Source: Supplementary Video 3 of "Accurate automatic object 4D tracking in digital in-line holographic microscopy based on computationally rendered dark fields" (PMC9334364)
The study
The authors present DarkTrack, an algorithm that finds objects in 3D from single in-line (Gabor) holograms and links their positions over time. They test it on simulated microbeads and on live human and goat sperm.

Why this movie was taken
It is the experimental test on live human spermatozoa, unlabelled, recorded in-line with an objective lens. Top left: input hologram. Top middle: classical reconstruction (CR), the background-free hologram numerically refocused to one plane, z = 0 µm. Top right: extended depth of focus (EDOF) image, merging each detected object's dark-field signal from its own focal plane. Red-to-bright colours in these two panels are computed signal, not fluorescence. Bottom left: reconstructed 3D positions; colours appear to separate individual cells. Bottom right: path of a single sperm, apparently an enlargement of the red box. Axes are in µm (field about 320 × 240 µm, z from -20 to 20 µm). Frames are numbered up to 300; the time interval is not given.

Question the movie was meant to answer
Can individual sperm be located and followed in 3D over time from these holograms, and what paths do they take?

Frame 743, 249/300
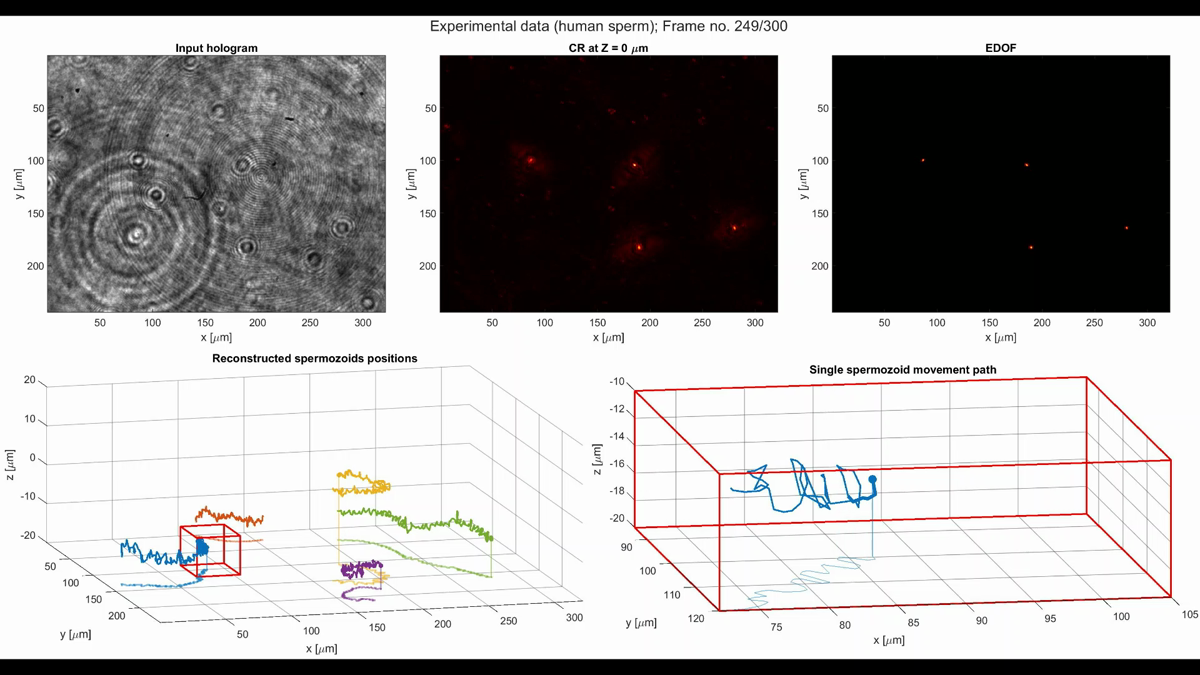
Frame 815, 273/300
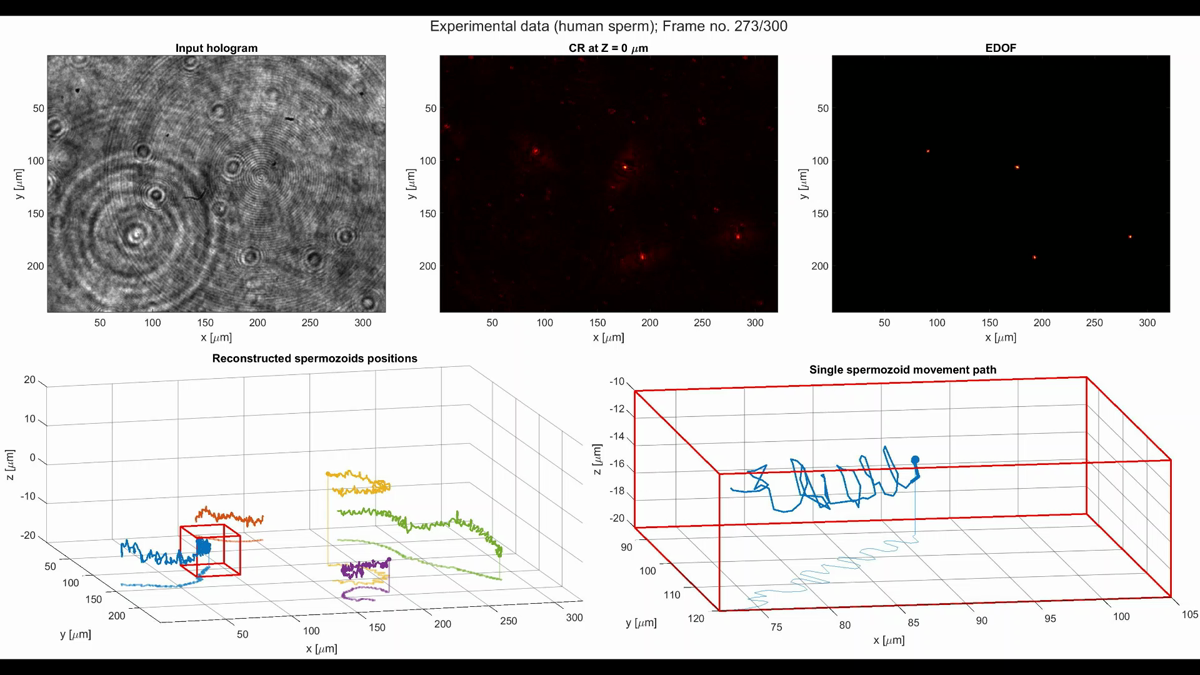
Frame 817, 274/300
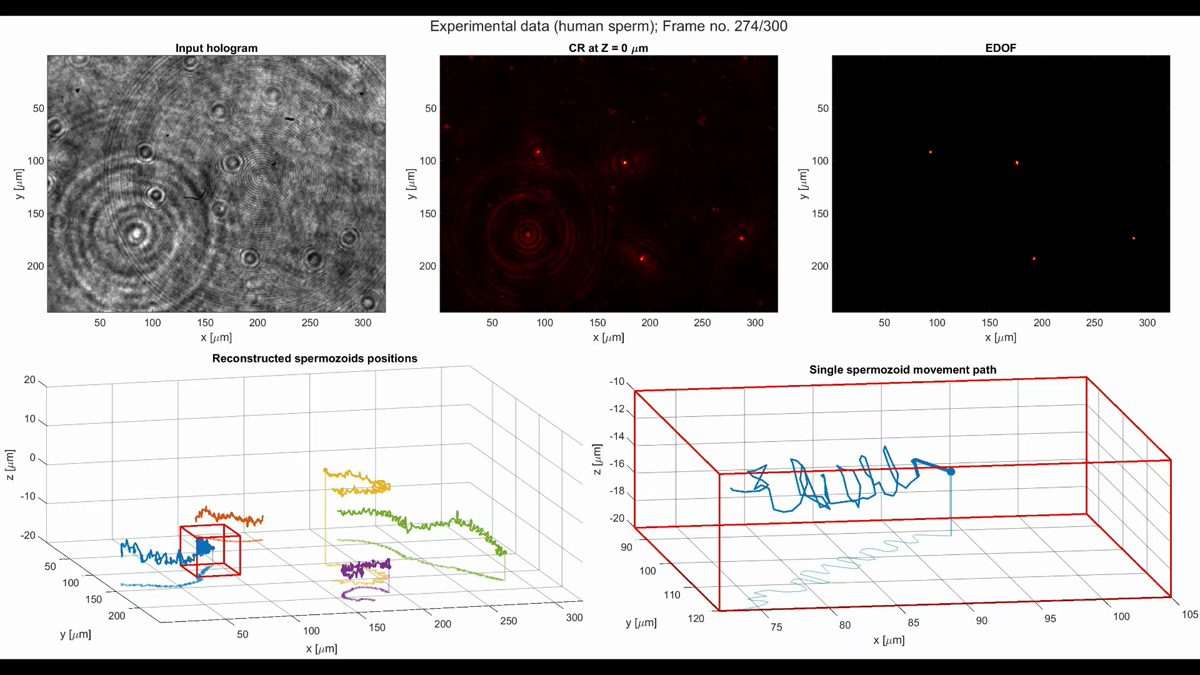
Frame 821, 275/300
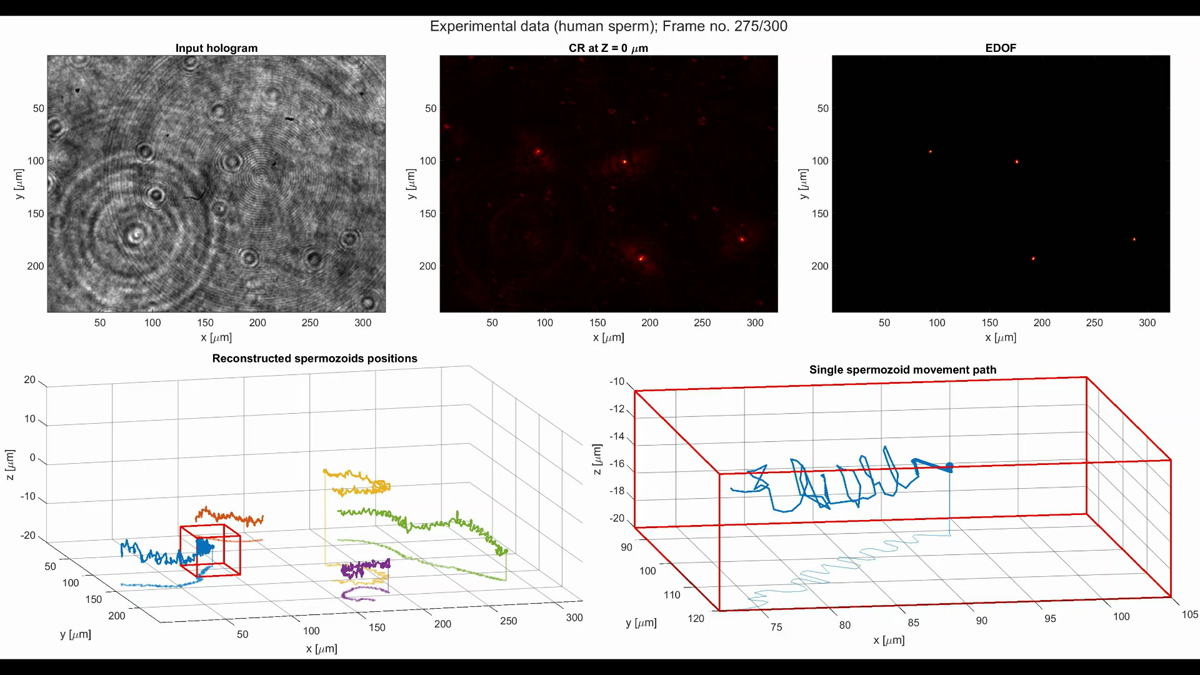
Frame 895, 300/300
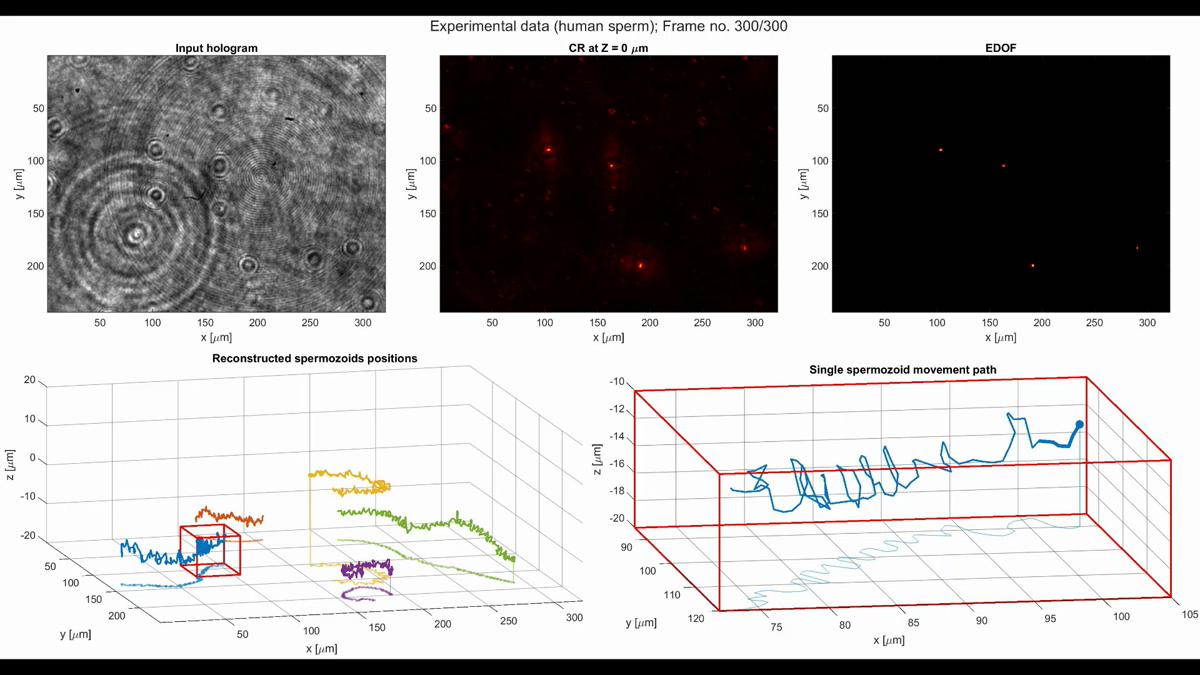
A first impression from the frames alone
Wobble, cadence and turning sense change together in one cell. Until frame 815 the cell lays down narrow loops every nine to ten clock frames while moving toward lower y. Afterwards its side-to-side swing about doubles, one swing takes about 12-14 frames, and the net course turns toward higher x, reversing its earlier curvature while net progress stays similar. One change in flagellar waveform, such as a larger, slower and more asymmetric bend, could produce all three; this is inference. The change begins at a shared jump, probably skipped frames, so its onset is hidden and the first part may be distorted. The later swings come after that jump.

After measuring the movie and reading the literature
One sperm's wobble widens after skipped frames
After a break in the recording, one human sperm of four still in view makes two swings about twice as wide in the image plane as just before, but its rhythm and turning change little, and similar jumps in wobble width happen elsewhere in the movie.

What cannot be shown comes first. The moment of change was not recorded, no flagellum is resolved, no timestamps are given, and only two swings follow. A common flagellar cause is therefore untested. The claim rests on 1 of 4 cells and one event.

The wider wobble itself is real. I rebuilt the paths of all five tracked cells over the displayed clock frames. In the low-x cell, swings of mostly 1.3-2.8 µm become 5.1 and 5.5 µm after clock 275, and lateral spread exceeds every earlier 26-frame window. Locating the diffraction rings in the raw hologram, independent of the authors' algorithm, gives the same result.

It is less exceptional than it looks. Comparing adjacent 20-frame windows, the rise is 1.81-fold; this cell rose 2.10-fold at clock 176, and green, yellow and purple each had earlier rises above 2-fold. Yellow also widens at clock 274, though part of its track there is interpolated; green and purple narrow. Head yaw in the last swings is 51-60°, but this cell reached 63-78° at times before clock 91, and 17% of earlier windows match the last one.

The other two parts are weak. One swing already took about 10-11 frames immediately before the jump; afterwards estimates run from 10 to 14. Skipped frames earlier shorten apparent cycles and exaggerate the contrast. Course shifts by about 35° when measured over whole cycles, but by 16° end to end, which about half of earlier positions equal. The earlier curvature had already ended near clock 180, so a reversal at the jump is not supported.

The jump is shared by at least three cells, with a small background change and no field shift, so frames are probably missing.

Part of the doubling is geometry. Before, sideways and depth motion were tightly coupled, as for a flat loop tilted out of the image plane; afterwards they are not. Counting depth, the wobble grows 1.6-fold, and depth is the least certain axis.

My best reading is ordinary fluctuation of wobble width and plane in a progressive sperm, about 60%; a discrete behavioural switch is about 20%.

The paper plots this path, large final loops included, in Fig. 4e but describes only 'characteristic spiral trajectories'; Fig. S2 shows only optics. Nearest is PMC6736438, where single human sperm switch spontaneously between such swing widths. What is left as new is one untimed 3D example.

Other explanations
1. A discrete spontaneous switch to a wider, still progressive swimming type: about 20%. For: 2 to 5 µm swings match types 1 and 2 of PMC6736438. Against: two swings only, onset unrecorded. Needed and not possible here: flagellum imaging, timestamps, a longer record.
2. Pure geometry, an unchanged swing turned into the image plane: about 12%. For: coupling -0.81 to -0.16; twisted ribbons known. Against: 1.6-fold total rise, though z is imprecise.
3. Sampling artefact as cause of the width: under 3%, since green keeps 6-8 frame cycles and time scaling cannot widen a path. As contributor to the period difference about 35%: skipped frames shorten earlier cycles; purple's cycles near 11 frames also look long late in the movie.
4. Tracking or focus error: under 3%; raw-hologram rings agree to about 0.12 µm. One unshared 2.5 µm blue step at clock 296 remains unexplained.
5. Disturbance at clock 274 acting on cells: under 5%. For: background change, and yellow widens too. Against: green and purple narrow; of 11 earlier jumps tested in blue, 10 had ratios 0.56-1.10 and one 2.10.

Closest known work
PMC6736438 (passages opened) is nearest: single human sperm switch behaviour spontaneously, about 6.4 times a minute; type 1 head swing about 2-4 µm, type 2 about 3-8 µm and still progressive. Same: swing going from about 2 to 5 µm in a progressive cell. Differs: long, timed 2D records with visible flagella. Left as new: only a 3D, untimed head track of one such episode, already plotted in Fig. 4e. PMC4354980 (passages opened): sparse rolling in mouse sperm abruptly changes trajectory with unchanged beat frequency. PMC8249298 (passages opened): human sperm heads follow a twisted ribbon whose wiggle plane rotates. PMC10729817 (passages opened): human head rotation in 3D. PMC5680276 and PMC13187331: openings seen only.

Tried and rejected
My first version said that no other cell widened and that earlier skips had no such effect; the test in a check contradicts both (yellow at 274; blue at 176), so I lowered the switch reading from 60% to 20%. Drop-line endpoints in the enlarged panel hooked onto the drawn floor path; replaced by EDOF centroids and raw-hologram rings. Field shift: under 0.05 px. Heading depends on the measure: about 35° by whole cycles, 16° end to end. A first yaw run failed for memory and was repeated.

